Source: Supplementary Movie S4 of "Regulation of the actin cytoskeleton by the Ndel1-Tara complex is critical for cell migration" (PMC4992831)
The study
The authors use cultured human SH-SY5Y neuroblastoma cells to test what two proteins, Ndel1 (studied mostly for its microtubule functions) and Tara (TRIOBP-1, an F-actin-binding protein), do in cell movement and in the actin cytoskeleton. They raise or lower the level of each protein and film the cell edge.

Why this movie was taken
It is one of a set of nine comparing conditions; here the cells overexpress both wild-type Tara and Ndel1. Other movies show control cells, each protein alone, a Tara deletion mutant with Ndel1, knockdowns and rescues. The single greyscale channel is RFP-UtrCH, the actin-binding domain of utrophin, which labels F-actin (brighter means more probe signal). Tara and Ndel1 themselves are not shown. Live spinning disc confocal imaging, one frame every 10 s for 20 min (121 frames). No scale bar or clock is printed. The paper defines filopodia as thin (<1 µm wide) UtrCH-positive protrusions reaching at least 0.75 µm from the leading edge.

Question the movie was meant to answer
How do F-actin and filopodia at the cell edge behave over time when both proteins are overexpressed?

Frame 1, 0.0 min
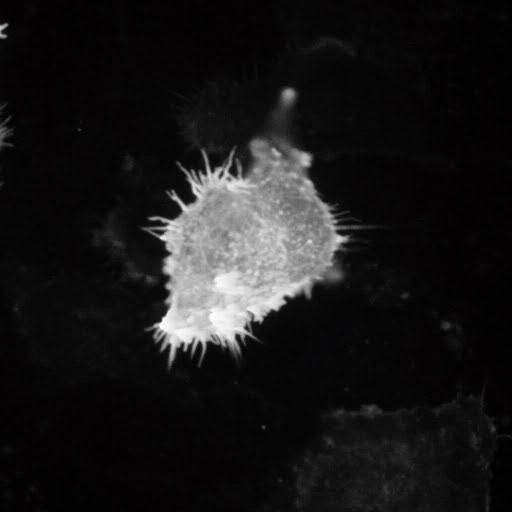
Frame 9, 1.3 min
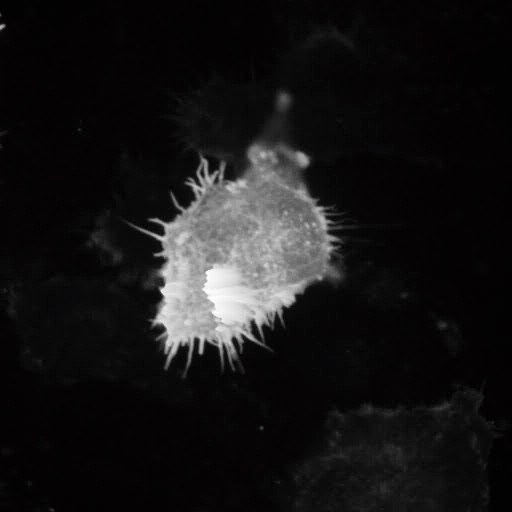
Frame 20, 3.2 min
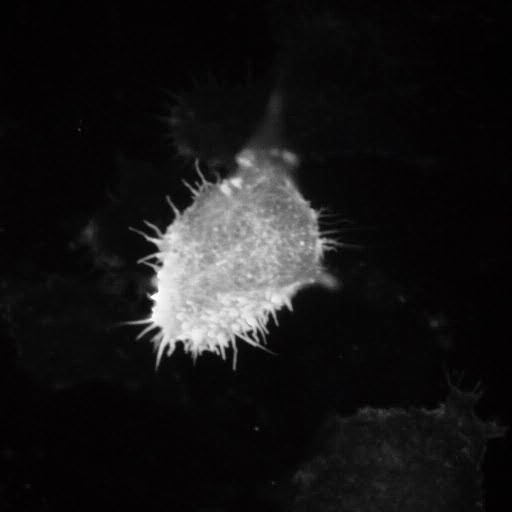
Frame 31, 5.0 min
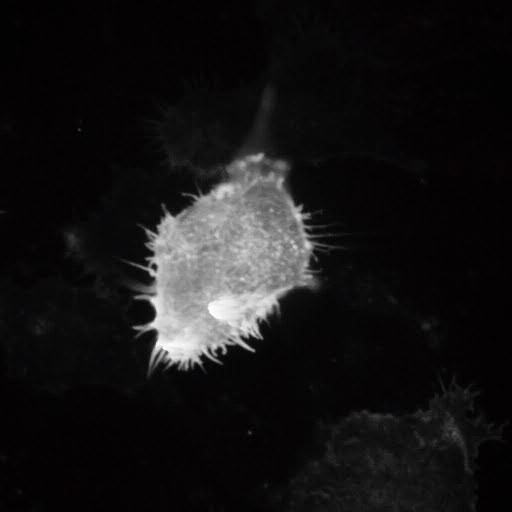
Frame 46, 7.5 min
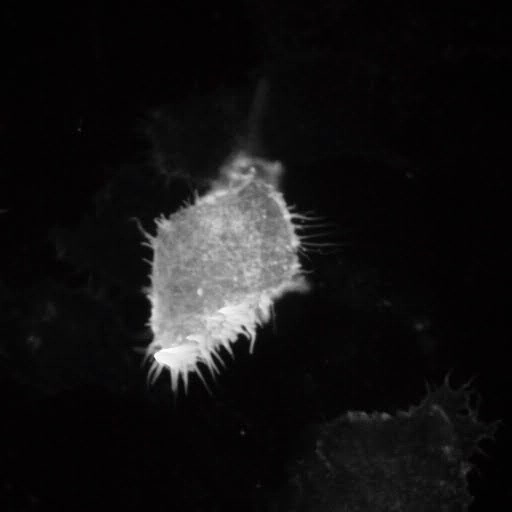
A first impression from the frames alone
Dense F-actin alternates between two neighbouring sites, then one site wins and the cell advances there. Seen: the dense UtrCH mass sits at the centre of the lower cortex at about 1-2 min, at the lower-left flank and corner at about 2.8-3.3 min, back at the centre at 4-5 min, mainly at the corner at about 6-7.5 min, and at the centre again by 8-10 min. The centre peaks are roughly 4 min apart, with corner peaks between them. After about 10.8 min the centre mass persists, the corner fades and collapses, and sustained advance begins. The notes treat these as separately timed ruffles and doubt a regular cycle. Inference: it may instead be two coupled excitable or competing sites that alternate until one dominates, a small-scale choice of cell front. Only about two alternations are seen, the sites overlap in time, and the first corner peak coincides with a field-wide brightening.

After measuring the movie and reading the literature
Actin front hands over once, not alternating sites
In this one cell, bright actin patches that seem to flicker between two spots are distorted by a probable camera saturation effect and do not take turns when measured, but the place where the cell pushes outward does change once, at about nine to ten minutes, and then creeps sideways along the edge.

What could not be tested comes first. There is one cell of this condition, no unsaturated recording and no perturbation, so cause is untested.

The first reader saw dense F-actin swap between the centre of the lower margin and the lower-left corner, with one site finally winning. The patches do appear in that order by eye. What they report is less secure.

The mass is not a faithful image of actin. In row after row it jumps in brightness at its left side and declines to the right, leaving a sawtooth border and, in early masses, little texture. Interior left-to-right rises outnumber falls 2412 to 885, a rightward bias not seen in the five other movies opened, although cell geometry also affects this ratio. I infer detector saturation smeared along rows. Separately, between frames 13 and 16 three cells all brighten by 8-13%, just when the first corner peak is said to occur.

Relative to the cell body, in all 121 frames, the corner stays at 1.24-1.36 until about 9 min, with no cycle, then falls. The centre's bright area does dip and return. Corner and centre are positively correlated at zero lag in frames 1-66 (+0.32 raw, +0.44 detrended). Negative values do appear at 2-3 min lag in frames 22-66, untested for chance; with the positive zero lag they do not describe turn-taking. The reader's refuting condition at zero lag is met.

The cell outline gives a different picture. A stationary speck shows about 51 px of stage drift. With that removed, the fastest advance lies at the centre, slowly, in minutes 0-2, at the corner from 3 to 9 min, and at the centre again from 10 min, moving to the right side by 20 min. The corner lobe retracts meanwhile. Corner and centre edge velocities are opposed (r=-0.92), but from only two exchanges, the first overlapping the brightness step. This is one clear handover in one cell, not an oscillator. Against smooth sideways travel, the intensity peak moves in steps and the edge first shifted the other way.

Sideways hotspot movement appears in 1 of 5 other movies (control S1, for part of it), and loss of one of two active ends in 1 of 5 (Tara-only S2). Nothing ties either to Tara plus Ndel1.

The paper reports filopodia length, lifetime and number, and nothing on this in the passages, Fig. 5 or Fig. S5. PMC3914813 already describes transient lamellipodia taking over the lead and moving laterally; PMC4900667 covers competing fronts.

Verdict: the patches and a single late handover are there; coupled alternating sites are not supported.

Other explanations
1. One-off competition, in which centre growth makes the corner collapse, for example through membrane tension or a limiting pool (about 20%). For: corner retraction and centre advance coincide from about 10 min; S2 loses one of two active ends (1 of 5). Against or missing: no causal test; retraction of an old lobe beside a new one needs no inhibition.
2. Two coupled excitable sites alternating with about a 4 min cycle (about 8%). For: patches swap by eye; edge velocities r=-0.92; negative intensity correlations at 2-3 min lag in frames 22-66; the centre's bright fraction returns. Against: positive zero-lag correlation, no corner cycle, only two edge exchanges, 0 of 5 other movies.
3. Pure imaging artefact (about 8%). For: smear and global brightness step. Against: outlines and filopodia change well beyond the saturated pixels.
4. Stage drift or cell rotation (about 4%). Against: speck-corrected outlines keep the change of edge position; rotation of the whole cell was not measured separately.

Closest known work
Nearest: PMC3914813 (opened, selected passages). Transient lamellipodia appear and retract, one can be stabilised and take over the lead; protrusions travelling along the perimeter and bulges moving laterally ('V-state') are described. Same: handover and sideways shift. Differs: review of data plus model, other cells. Left as new: only that one SH-SY5Y cell overexpressing Tara and Ndel1 does it.
PMC4900667 (opened, selected passages): membrane tension as a global inhibitor lets sites of actin assembly compete; two-site competition is simulated. Differs: neutrophils, with perturbations.
PMC3199247 (opened, selected passages): periodically alternating symmetric/asymmetric actin patterns and alternating PTEN ingression in Dictyostelium; repeated over several cycles, unlike here.
PMC7380942 (abstract only): Rac1/Rho oscillations drive protrusion and retraction at the front.
PMC3561409 (abstract only) concerns EMCCD noise; no opened paper documents the row-wise smear.

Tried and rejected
A first drift track locked onto empty background because of a mistaken start position; the speck track in a check (start signal 39.9) replaces it. Neighbour-cell phase correlation agreed in direction (-37.6 px), but that cell may move. A second test of patch-edge sharpness showed S4 left rises steeper than right falls (9.0 vs 4.3), but S9 gave a similar ratio (13.1 vs 6.1) with only 146 left edges and an out-of-focus bright object, which weakens that test as specific to S4; I rely on a check and the profiles. S5 shows the opposite bias in a check (448:1056), which fits its bright right-hand tip, so cell geometry contributes to this ratio. Mean detrended correlation at fixed angular separations was near zero in all six movies, giving no support for lateral inhibition. The flank follows the centre by about 2 min, but that is a single early event overlapping the brightness step. The S1 hotspot first moves slightly the other way (114 to 126 deg) and jumps back to 102-153 deg after 16 min, so its 8.1 deg/min holds only for the chosen window.

